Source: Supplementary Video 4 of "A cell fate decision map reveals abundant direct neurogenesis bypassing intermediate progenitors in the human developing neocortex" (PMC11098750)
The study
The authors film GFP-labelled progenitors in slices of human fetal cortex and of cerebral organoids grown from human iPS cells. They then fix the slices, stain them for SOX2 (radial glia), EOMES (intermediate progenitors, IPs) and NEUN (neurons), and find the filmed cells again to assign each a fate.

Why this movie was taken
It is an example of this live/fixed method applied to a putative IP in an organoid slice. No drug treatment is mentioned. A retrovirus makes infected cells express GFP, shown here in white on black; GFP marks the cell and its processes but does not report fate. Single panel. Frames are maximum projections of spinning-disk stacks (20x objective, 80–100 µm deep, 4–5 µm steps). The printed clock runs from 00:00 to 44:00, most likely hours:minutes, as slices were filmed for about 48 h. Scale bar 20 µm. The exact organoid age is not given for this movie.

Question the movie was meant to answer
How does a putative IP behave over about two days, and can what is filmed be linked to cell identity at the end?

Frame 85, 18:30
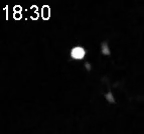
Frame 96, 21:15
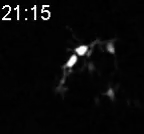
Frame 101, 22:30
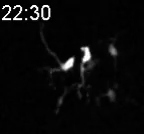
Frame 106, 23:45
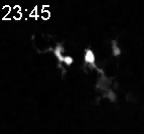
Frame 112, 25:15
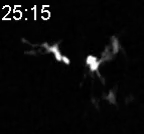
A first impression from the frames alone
Arbor type changes abruptly across mitosis, and in both daughters. Seen: for about 16 h before division the parent mostly carries fine, short branches, including at 16:00 and 17:15 when its soma is already saturated. Within 15 to 60 min of cytokinesis each daughter starts to make thick or very long processes of several soma lengths with broad, growth-cone-like tips (20:00, 21:15, 22:30), and this style persists to 44:00. The parent did make a thick leading process around 02:15 to 02:45, so the change is in how common and long such processes are. Because the soma was already saturated before mitosis, better GFP visibility alone is an unlikely cause. Inference: mitosis may act as a switch to a new cytoskeletal programme, possibly neuronal, and its appearance in both sisters may point to a symmetric outcome. A cell-cycle phase effect (G1 versus S/G2) is the main alternative.

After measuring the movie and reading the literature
Long processes appear soon after a progenitor divides
In one filmed division, a human progenitor with mostly short branches pulled them all in, and its two daughters (later assigned as neurons) put out longer processes, one within half an hour and the other about one and a half hours after dividing, which fits ordinary regrowth and early neuron development and does not show a new switch.

This is one division of one putative intermediate progenitor, so no claim here reaches beyond it. The tests that would decide the cause (many divisions sorted by fate, a cell-cycle reporter, unsaturated stacks) cannot be run on this material.

What is seen is clear. For most of the film before 18 h the cell carries short, moving branches. They vanish between 18:15 and 18:30, the cell is a smooth ball until 19:15, and it divides at 19:30. One daughter's process is 36 µm long by 20:00 and 57 µm by 20:15. The other stays in the parent's range until 20:45; from 21:00 it sends a thin process north-east, seen by eye but cut by my mask, and a second one measures 70 µm at 22:15. So one of two daughters fits the reader's "15 to 60 min"; the other is later.

At a fixed grey level the longest reach rises from a median of 17-21 µm in the parent to 35-39 µm in the daughters, and it rises at all three levels tried. Neighbours brightened only 10-20 percent over the division. Halving the daughters' intensity leaves the rise at two levels but removes it at the strictest, and a threefold change would remove most of it. I think the early rise is real, though the saturated soma prevents proof.

"Abrupt change of arbor type" is too strong. The parent had long processes early, at 02:00-02:45 and 05:30-06:30. Whether its reach declined before mitosis depends on the threshold. Persistence to 44:00 is undecided: uncorrected late arbors are larger than the parent's, those corrected for an assumed twofold brightening are not, and the neighbours do not settle the correction.

Figure 2d uses this very cell and assigns both daughters as neurons, in line with the reader's guess of a symmetric outcome. It does not show that the arbor reports fate. The stain comes a day later, one daughter also looks SOX2 positive, and a reviewer noted that the mother's identity cannot be assigned. A SOX2+ daughter elsewhere in the paper also regrows a process, but more slowly.

The nearest paper opened, on mouse basal progenitors, has neuronal neurites 12-45 min after mitosis with sisters out of step. Human neuroepithelial daughters also regrow processes with growth cones. The best reading is mitotic withdrawal and quick re-extension, probably in young neurons. What is left as new is a single human example.

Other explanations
1. Mitosis switches on a new neuronal programme (about 15%). For: 2 of 2 daughters assigned neurons; longest reach rises at all three thresholds; uncorrected late arbors stay larger. Against: the parent had long processes earlier; the sisters differ in timing; regrowth is known in non-neuronal daughters; Attardo et al. argue the neuronal phenotype can start before mitosis. Mechanism untested.
2. Cell-cycle effect alone (G1 long, S/G2 short), overlapping with the best explanation. For: level-12 parent reach falls from median 33 to 25 µm before division. Against: at levels 20 and 35 there is no such decline (17, 18, 21 and 14, 9, 15), and the level-12 fall may come from neighbours touching the mask. No cell-cycle reporter.
3. Better GFP visibility (about 12% as the main cause of the early rise). For: main soma saturated from about frame 31; 2x dimming removes the rise at level 35 and 3x at level 20. Against: neighbours rose only 1.1-1.2x over the division. For late hours undecided.
4. Time or slice environment (about 5%). For: neighbour A, not seen to divide, shows long processes after about 29-31 h. Against: 9 h or more later than this division.
5. Superposed sister arbors inflate totals: true for total length, not for per-daughter reach.

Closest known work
Nearest: PMC2398773 (opened). Mouse basal progenitors divide into two neurons; Tubb3-mGFP appears on average 45 min after mitosis, in neurites as early as 12 min, and one pair started at 24 and 72 min. Same: fast neurites, sisters out of step. Differs: mouse, reporter onset, not arbor length before versus after. Left as new: a human organoid example (1 division) with parent and daughter reach compared.
PMC5290330 (opened): human neuroepithelial cells retract the basal process for mitosis and both daughters regrow one with growth cone and branches. Differs: proliferative apical progenitors.
PMC11098750 (source, opened): Fig. 2d and Extended Data Fig. 6.
PMC4231986 (search abstract only): multipolar cells extend and retract processes.
PMC2951355 (search opening only): real-time imaging of human progenitor neurogenesis; not opened, could be closer.

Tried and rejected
Raw grey-level comparison was not enough because the main soma saturates, so three thresholds and 2x/3x dimming were used; 2x dimming fails at level 35. Positive control: the measure falls to 3 µm in the round cell and rises with the parent's early process. Neighbour A's first window was contaminated, so tighter windows and neighbour C were used. Growth away from the cleavage plane: left daughter within 16-37 degrees (frames 91-96), right inconsistent, with its longest process running back (about -145 degrees), so no claim. A two-hour lag between sisters was considered and withdrawn, because my mask cut the right daughter's early process; a re-measurement without that cut was not run.

